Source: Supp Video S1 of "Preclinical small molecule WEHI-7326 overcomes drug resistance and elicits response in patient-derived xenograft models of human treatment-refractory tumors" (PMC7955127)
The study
The authors test a new synthetic compound, WEHI-7326, as a possible anti-cancer agent, in human cancer cell lines in culture and in tumour models in mice.

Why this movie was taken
It is the vehicle-treated control (no WEHI-7326) for a companion movie of cells given the compound. The cells are SW480, a human colon carcinoma line, carrying H2B-mScarlet-I, a histone fusion that labels chromatin (red). They were filmed live on an IncuCyte S3; the frames show a transmitted-light image (grey) with red and green overlaid. The text available does not say what the green signal reports, so its meaning is unsure. Single panel. The field is 0.88 x 0.65 mm; scale bar 200 µm. The printed clock runs from 0d 0h 0m to 1d 0h 0m; with about 145 distinct frames this suggests roughly 10 min per frame (inferred, not stated).

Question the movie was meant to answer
How do SW480 cells without the compound look and behave over one day, in number, shape, nuclei and green signal, as a reference for the treated cells?

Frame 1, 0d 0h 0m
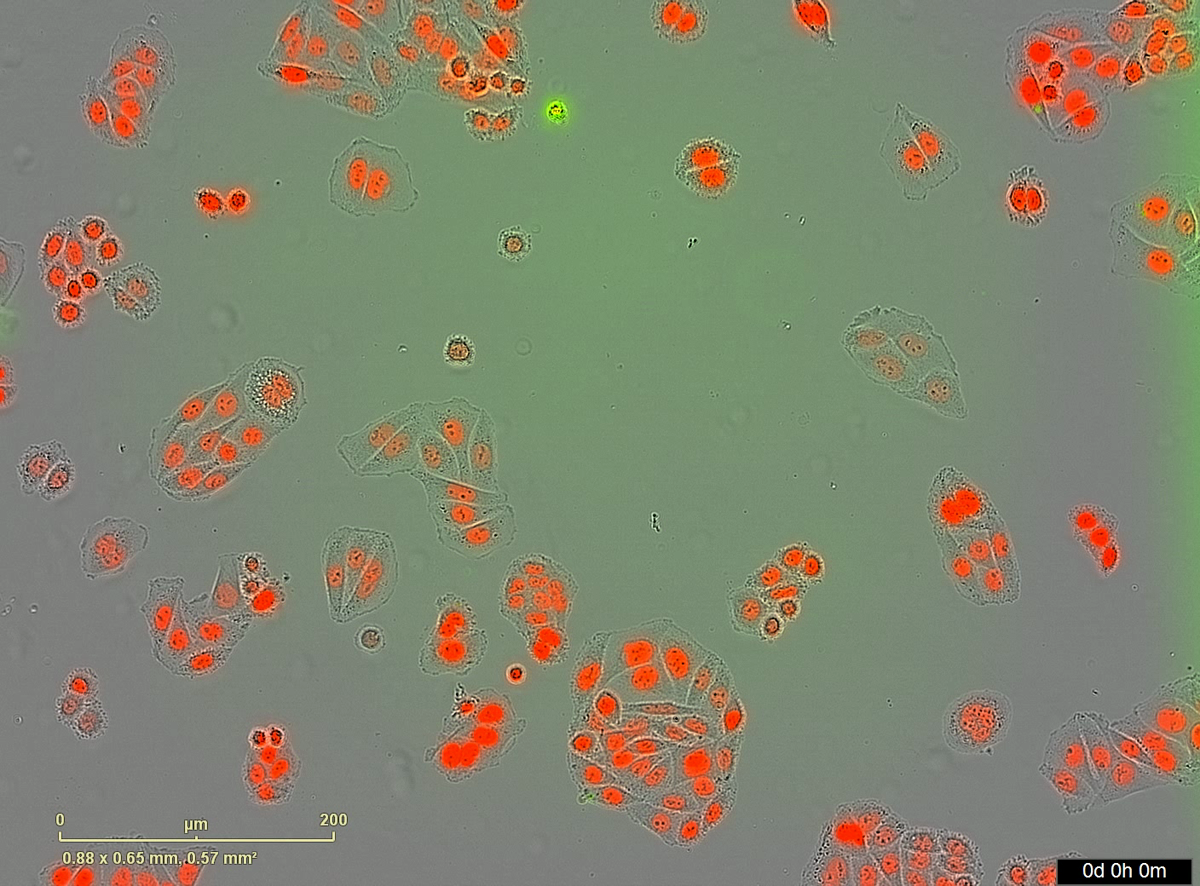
SW480 cells are growing here as small epithelial colonies, with no compound present, and most are in interphase. They derive from a human colon carcinoma and, as is known from other work, carry APC, KRAS and p53 mutations that keep them cycling when normal epithelium would stop. Each cell normally copies its DNA, rounds up, condenses and separates its chromosomes, then spreads again beside its sister, so islands enlarge by division. H2B-mScarlet-I sits in nucleosomes and so reports nuclear shape, chromosome condensation and fragmentation. This vehicle control will show how much division and death occur without WEHI-7326.

The culture starts sparse, with pairs and islands of up to a few dozen cells, flattened and pressed together along straight borders, and much bare substrate to grow into. Most nuclei are smooth ovals with dark nucleoli, as expected of interphase. Brightness varies widely between cells, probably mainly from unequal transgene expression. Some small round cells may be mitotic, poorly attached or dying; one frame cannot separate these. An isolated cell near the lower-right colony holds a cluster of about four nuclei, so untreated cells probably include failed divisions. Elsewhere, as in the vacuolated patch at the left island's edge, clustered nuclei could equally be close neighbours. One compact, rounded cell carries the second fluorescent signal strongly; it may be dead, but the reporter is unidentified, and the diffuse haze looks like background.

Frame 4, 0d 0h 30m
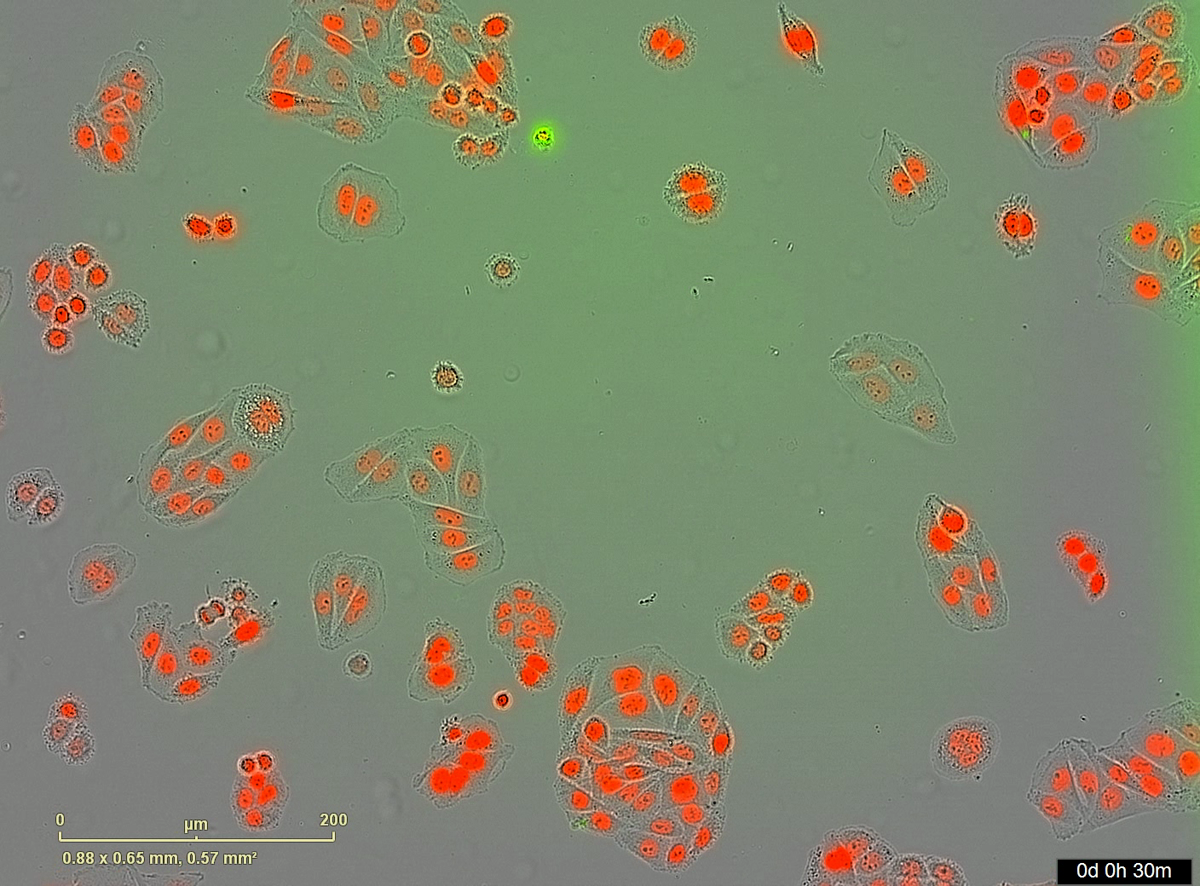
SW480 cells are entering mitosis asynchronously, as expected of a cycling population without compound. In the small colony at lower left, a flat cell beside the cluster of round cells rounds up within about 10 minutes. At 20 minutes its H2B forms a bar across the cell, a metaphase plate, and by 30 minutes there are two separated H2B masses in two apposed round halves, so it has passed through anaphase into cytokinesis. Rounding probably reflects loosened adhesions plus cortical actomyosin tension and osmotic swelling (PMC7423972), which make room for the spindle.

A cell inside the large upper island rounds up later; another at that island's edge is already round when it comes fully into view, so its entry cannot be timed. A further cell rounds at the tip of the elongated colony toward the right, where a crowded bright nuclear mass resolves into a rounded cell beside a neighbour; these are probably early mitoses, though their chromosomes are not resolved.

The vacuolated cells of the left island and the strongly green cell persist unchanged, and most nuclei remain in interphase. The shared displacement of all colonies is stage drift, not migration.

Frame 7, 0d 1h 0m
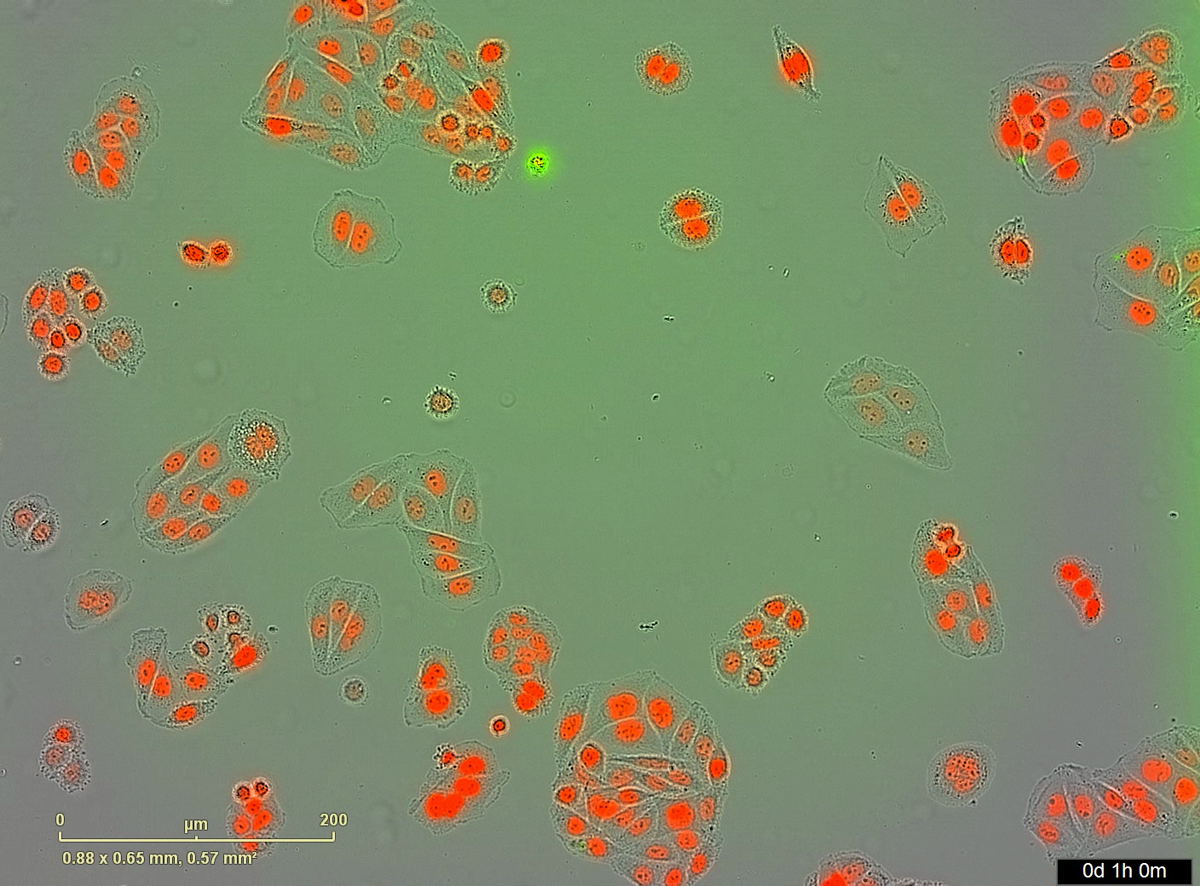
Two of the rounded SW480 cells have now divided, which supports the earlier reading of them as mitotic. In the large upper island, the inner cell is still a single sphere at 40 minutes and is two small round daughters by 50 minutes. The rounded cell at the tip of the elongated colony stays single until 50 minutes and is a closely apposed pair by 1 hour, each half with its own compact H2B mass. In both, the mother stays round for a few frames, then splits within one 10-minute interval. That pattern fits a spindle checkpoint that holds the cell until its chromosomes attach, then releases APC/C to cleave cohesin and trigger anaphase and cytokinesis, although none of those molecules is visible here.

The daughters in the lower-left colony have moved apart but remain round, so respreading is slower than cleavage. The rounded cell at the upper island's edge has not visibly divided. Interphase colonies, the vacuolated cells of the left island and the strongly green cell show little change, and no new death is evident.

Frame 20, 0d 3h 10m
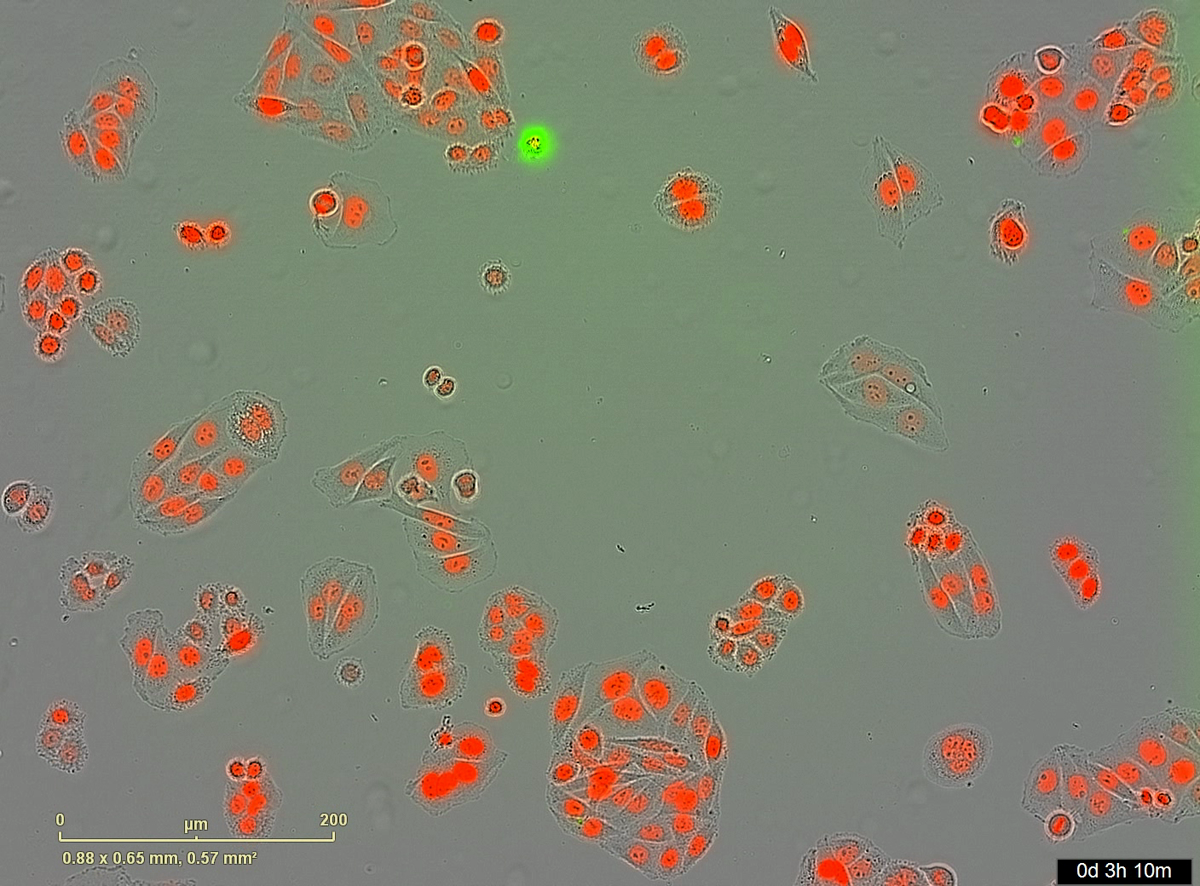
SW480 cells are now entering and finishing mitosis in many colonies, so the untreated cycle runs with little sign of arrest. In the central colony, two flat neighbours round up about 10-20 minutes apart; the first is spherical by 2h40 and irregular by 3h10, possibly cleaving. In the lower-right colony, a cell rounded at 2h30 is two small daughters by 2h50, and another has rounded nearby. One cell of the flat pair below the upper island rounds while its partner stays flat, so even neighbours are not synchronised.

The isolated spiky cell above the central colony was alive, not dying: it becomes a smooth sphere by 2h30 and two daughters by 3h10. At the far left, what looked like one cell with a lobed nucleus is two close neighbours dividing in turn. The first rounds by 2h, its H2B is in two masses at 2h10 and it is two daughters by 2h20; the second then forms a metaphase plate and divides by 2h50. The result is four cells, from two bipolar divisions about 30 minutes apart.

The strongly green cell brightens while the background haze fades; if it is dying, it could be taking up more dye, but the reporter remains unknown.

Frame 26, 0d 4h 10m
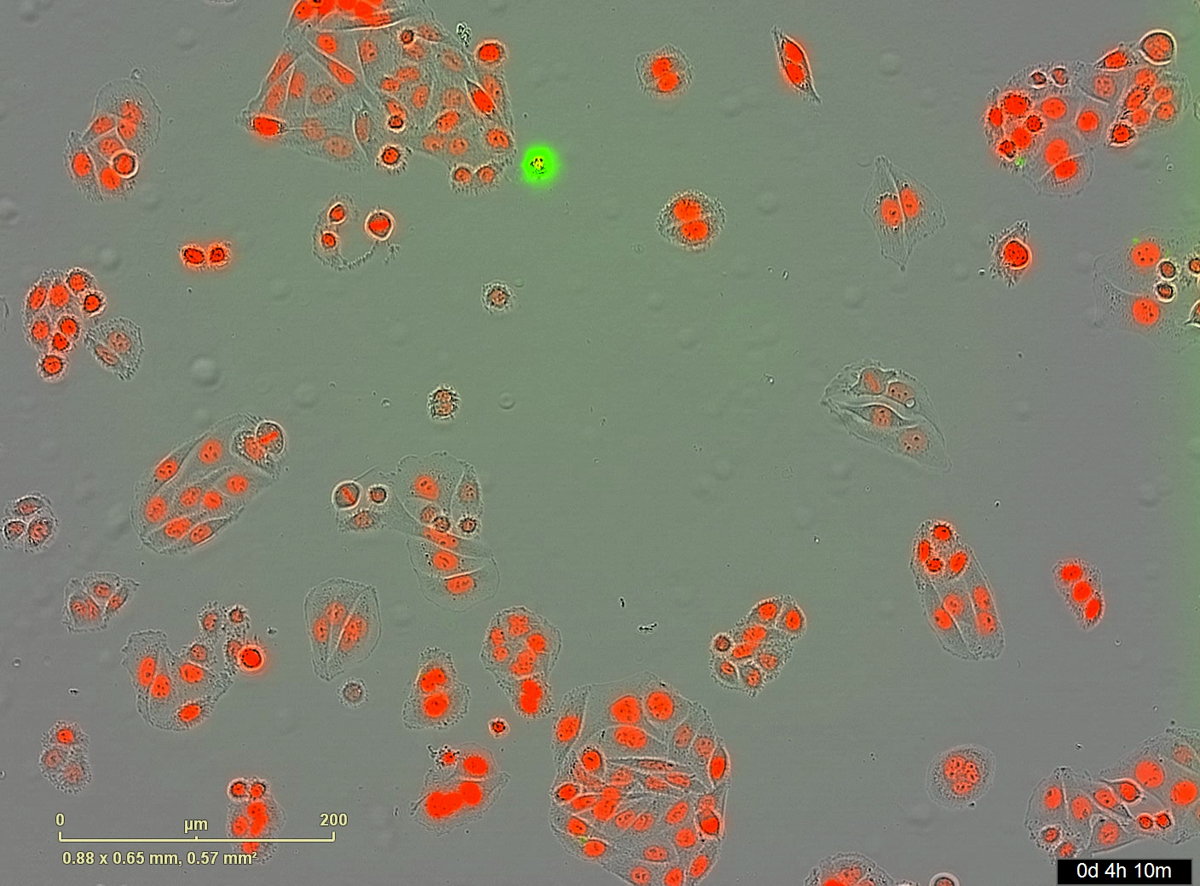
The untreated SW480 cells keep completing mitosis quickly, with neighbours dividing in succession. In the pair below the upper island, the rounded cell divides by 3h20. Its flat partner rounds only around 4h and now shows a chromatin bar, a metaphase plate. In the central colony, one left-hand cell is a sphere at 3h30 and two cells by 3h40; its neighbour then rounds and also forms a plate. Prompt alignment and cleavage suggest working spindles and a checkpoint that is satisfied without long arrest.

The vacuolated patch at the left island's edge has also changed: near 3h50 one part retracts into a rounded body with a chromatin bar, beside a nucleus that still looks like interphase. It is therefore probably two neighbours, one of them in metaphase, rather than a single cell with a lobed nucleus. In the small right-central colony, another cell condenses its chromatin into a bar while still fairly flat, so full rounding is not essential for alignment.

Daughters are re-adhering: the isolated pair becomes a compact, fringed doublet, and the four far-left cells have flattened. No new death is evident, and the strongly green cell persists.

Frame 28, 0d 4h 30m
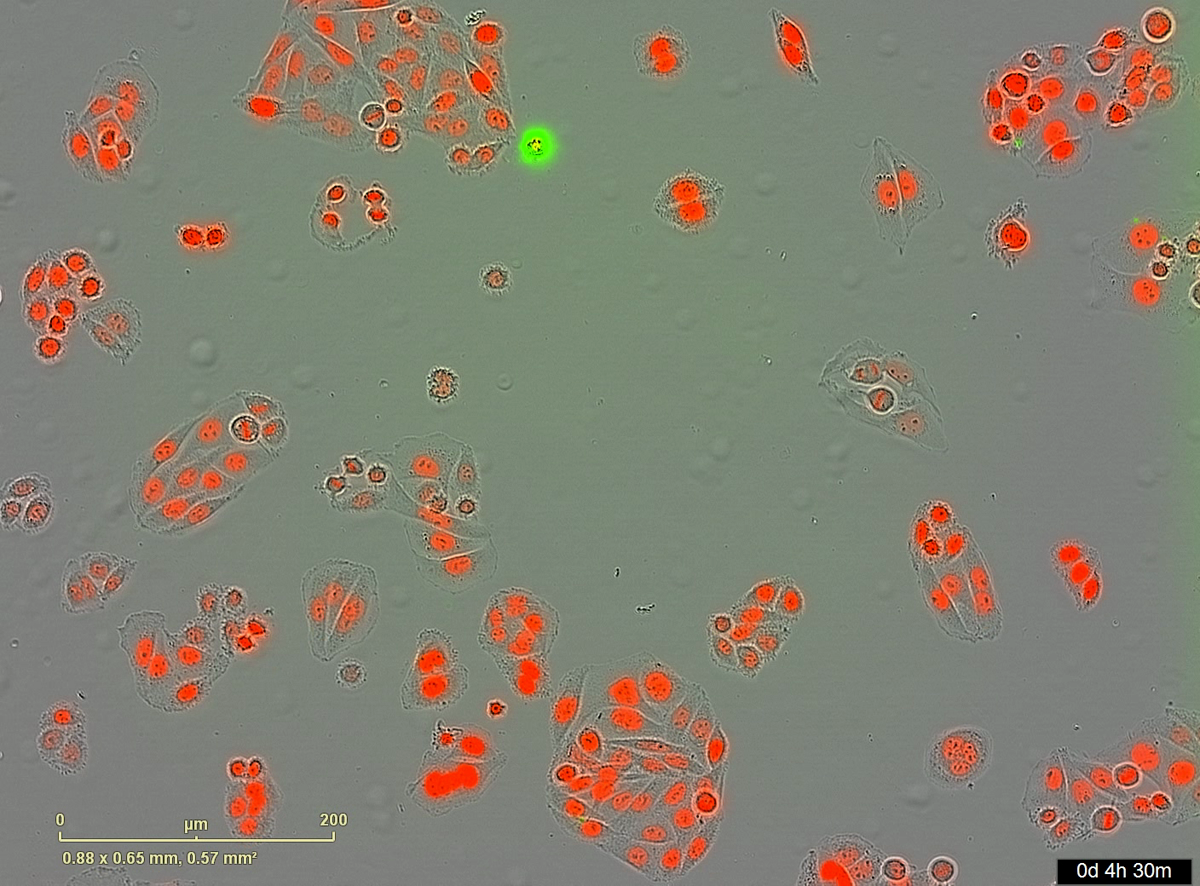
The SW480 cells are passing from aligned chromosomes to separate daughters within 10–20 minutes, confirming that the chromatin bars were metaphase plates. In the pair below the upper island, the second partner is still round at 4h20 and is two daughters by 4h30; the plate-bearing cell in the central colony follows the same course. The bright rounded cell in the lower-left colony also becomes two cells by 4h30. This abruptness fits checkpoint release and APC/C-driven loss of cohesin and cyclin B, although those molecules are not visible here.

At the left island's edge, the plate-bearing cell has split by 4h20, while its vacuolated neighbour rounds and forms its own plate by 4h30, so the patch did hold two cells, each able to divide.

New entries replace those leaving mitosis. In the small right-central colony, the cell that aligned while flat shows two separated chromatin bands by 4h30, and a neighbour rounds by 4h20 and has its own plate by 4h30; others round in the upper, lower-central and lower-right islands. No new death is evident.

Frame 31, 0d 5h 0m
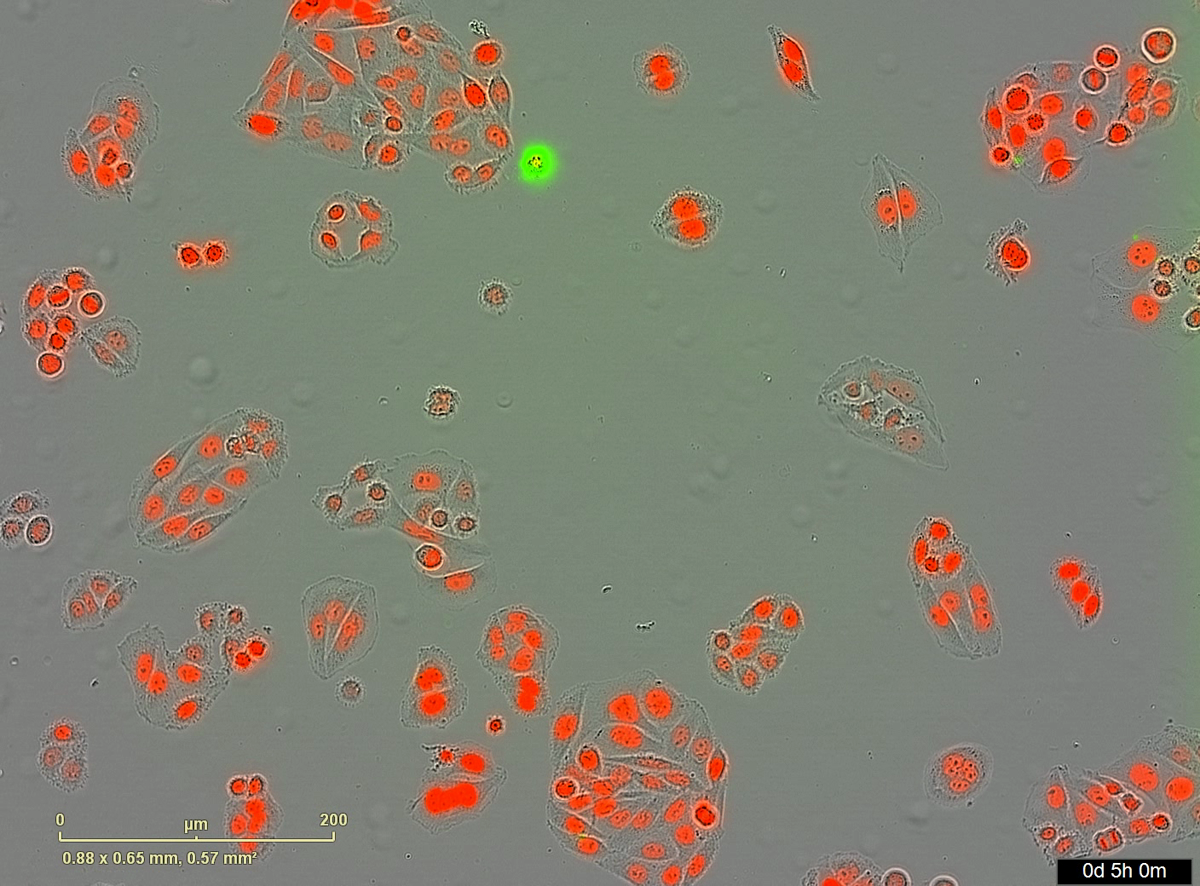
The SW480 cells show chromosome separation and cytokinesis as distinct steps here. In the lower-right colony, one rounded cell is pinched into an hourglass at 4h40 and is two daughters by 4h50, as expected of an actomyosin ring. Beside it, a second cell holds a metaphase plate that by 5h has become two parallel chromatin bands, probably anaphase, before its body has clearly cleaved.

The plate-bearing cell in the left island keeps its plate through 4h40, then divides by 4h50. The one in the right-central colony elongates at 4h40 and divides on the same schedule, as does a round cell in the upper island.

In the pair below the upper island, four daughters now surround a shared gap. The younger two flatten within about 30 minutes, while the older two, born more than an hour and a half ago, are still compact, so the pace of re-adhesion differs between sister pairs and is not set by age alone.

Entry into mitosis continues: a flat cell in the central colony rounds between 4h50 and 5h, and others round in the far-left and upper-right colonies. No new death is evident, and the strongly green cell persists.

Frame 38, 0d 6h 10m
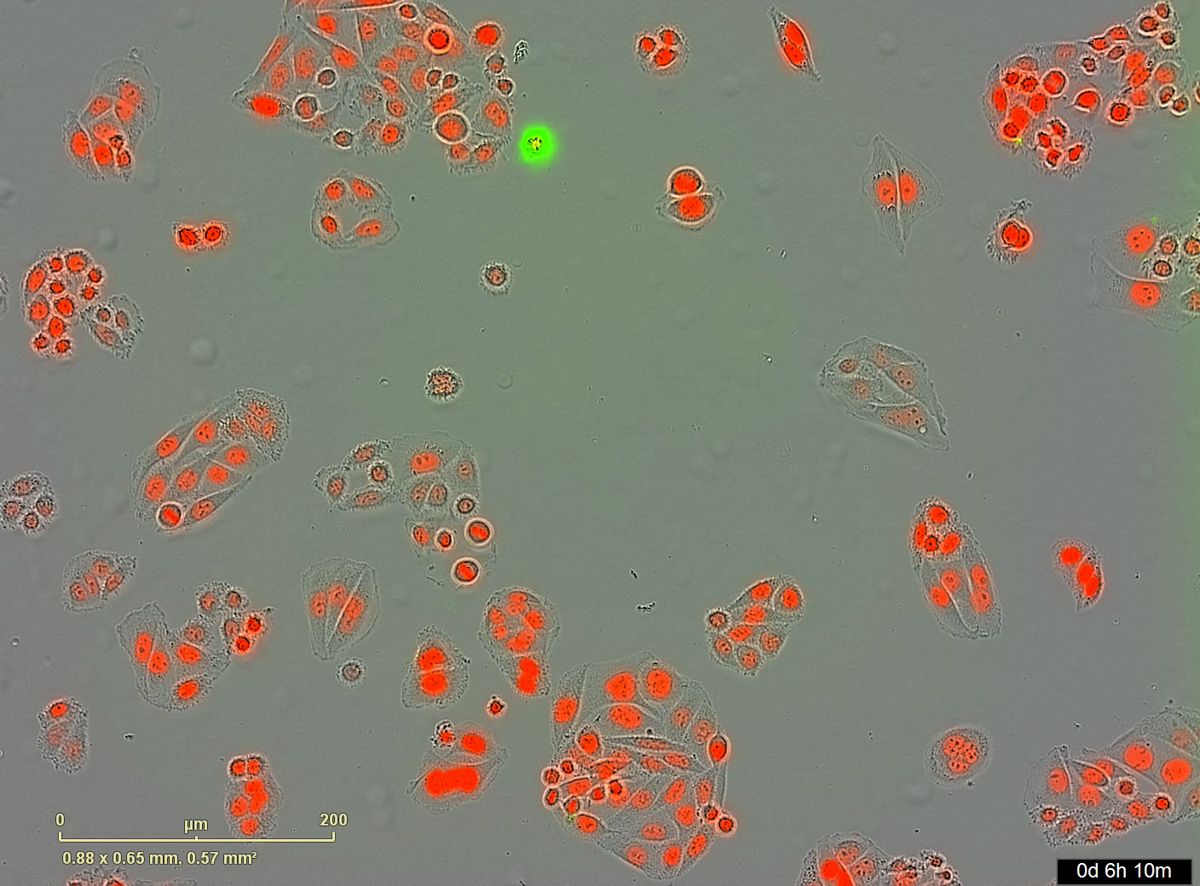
The SW480 cells are completing divisions faster than new ones stall, and daughters are returning to the substrate. In the central colony, three neighbours enter mitosis in succession. The cell already round at 5h is two small daughters by 5h40, when an adjacent, previously elongated cell has apparently rounded. The flat cell below rounds by 5h50, and both now carry metaphase plates. A cell at the lower end of the elongated left-hand island rounds around 6h and forms its plate within about 10 minutes, suggesting efficient spindle capture of chromosomes.

The anaphase cell in the lower-right colony has become separate cells, and small daughters have accumulated in the upper-right, far-left and lower-central colonies. In the small right-hand colony, cells that were rounded at 5h are flat with oval nuclei, so they have probably rebuilt adhesions after division.

One large round cell in the upper island has stayed undivided for at least 30 minutes, perhaps awaiting attachment of more chromosomes. No new death is evident, and the strongly green cell persists.

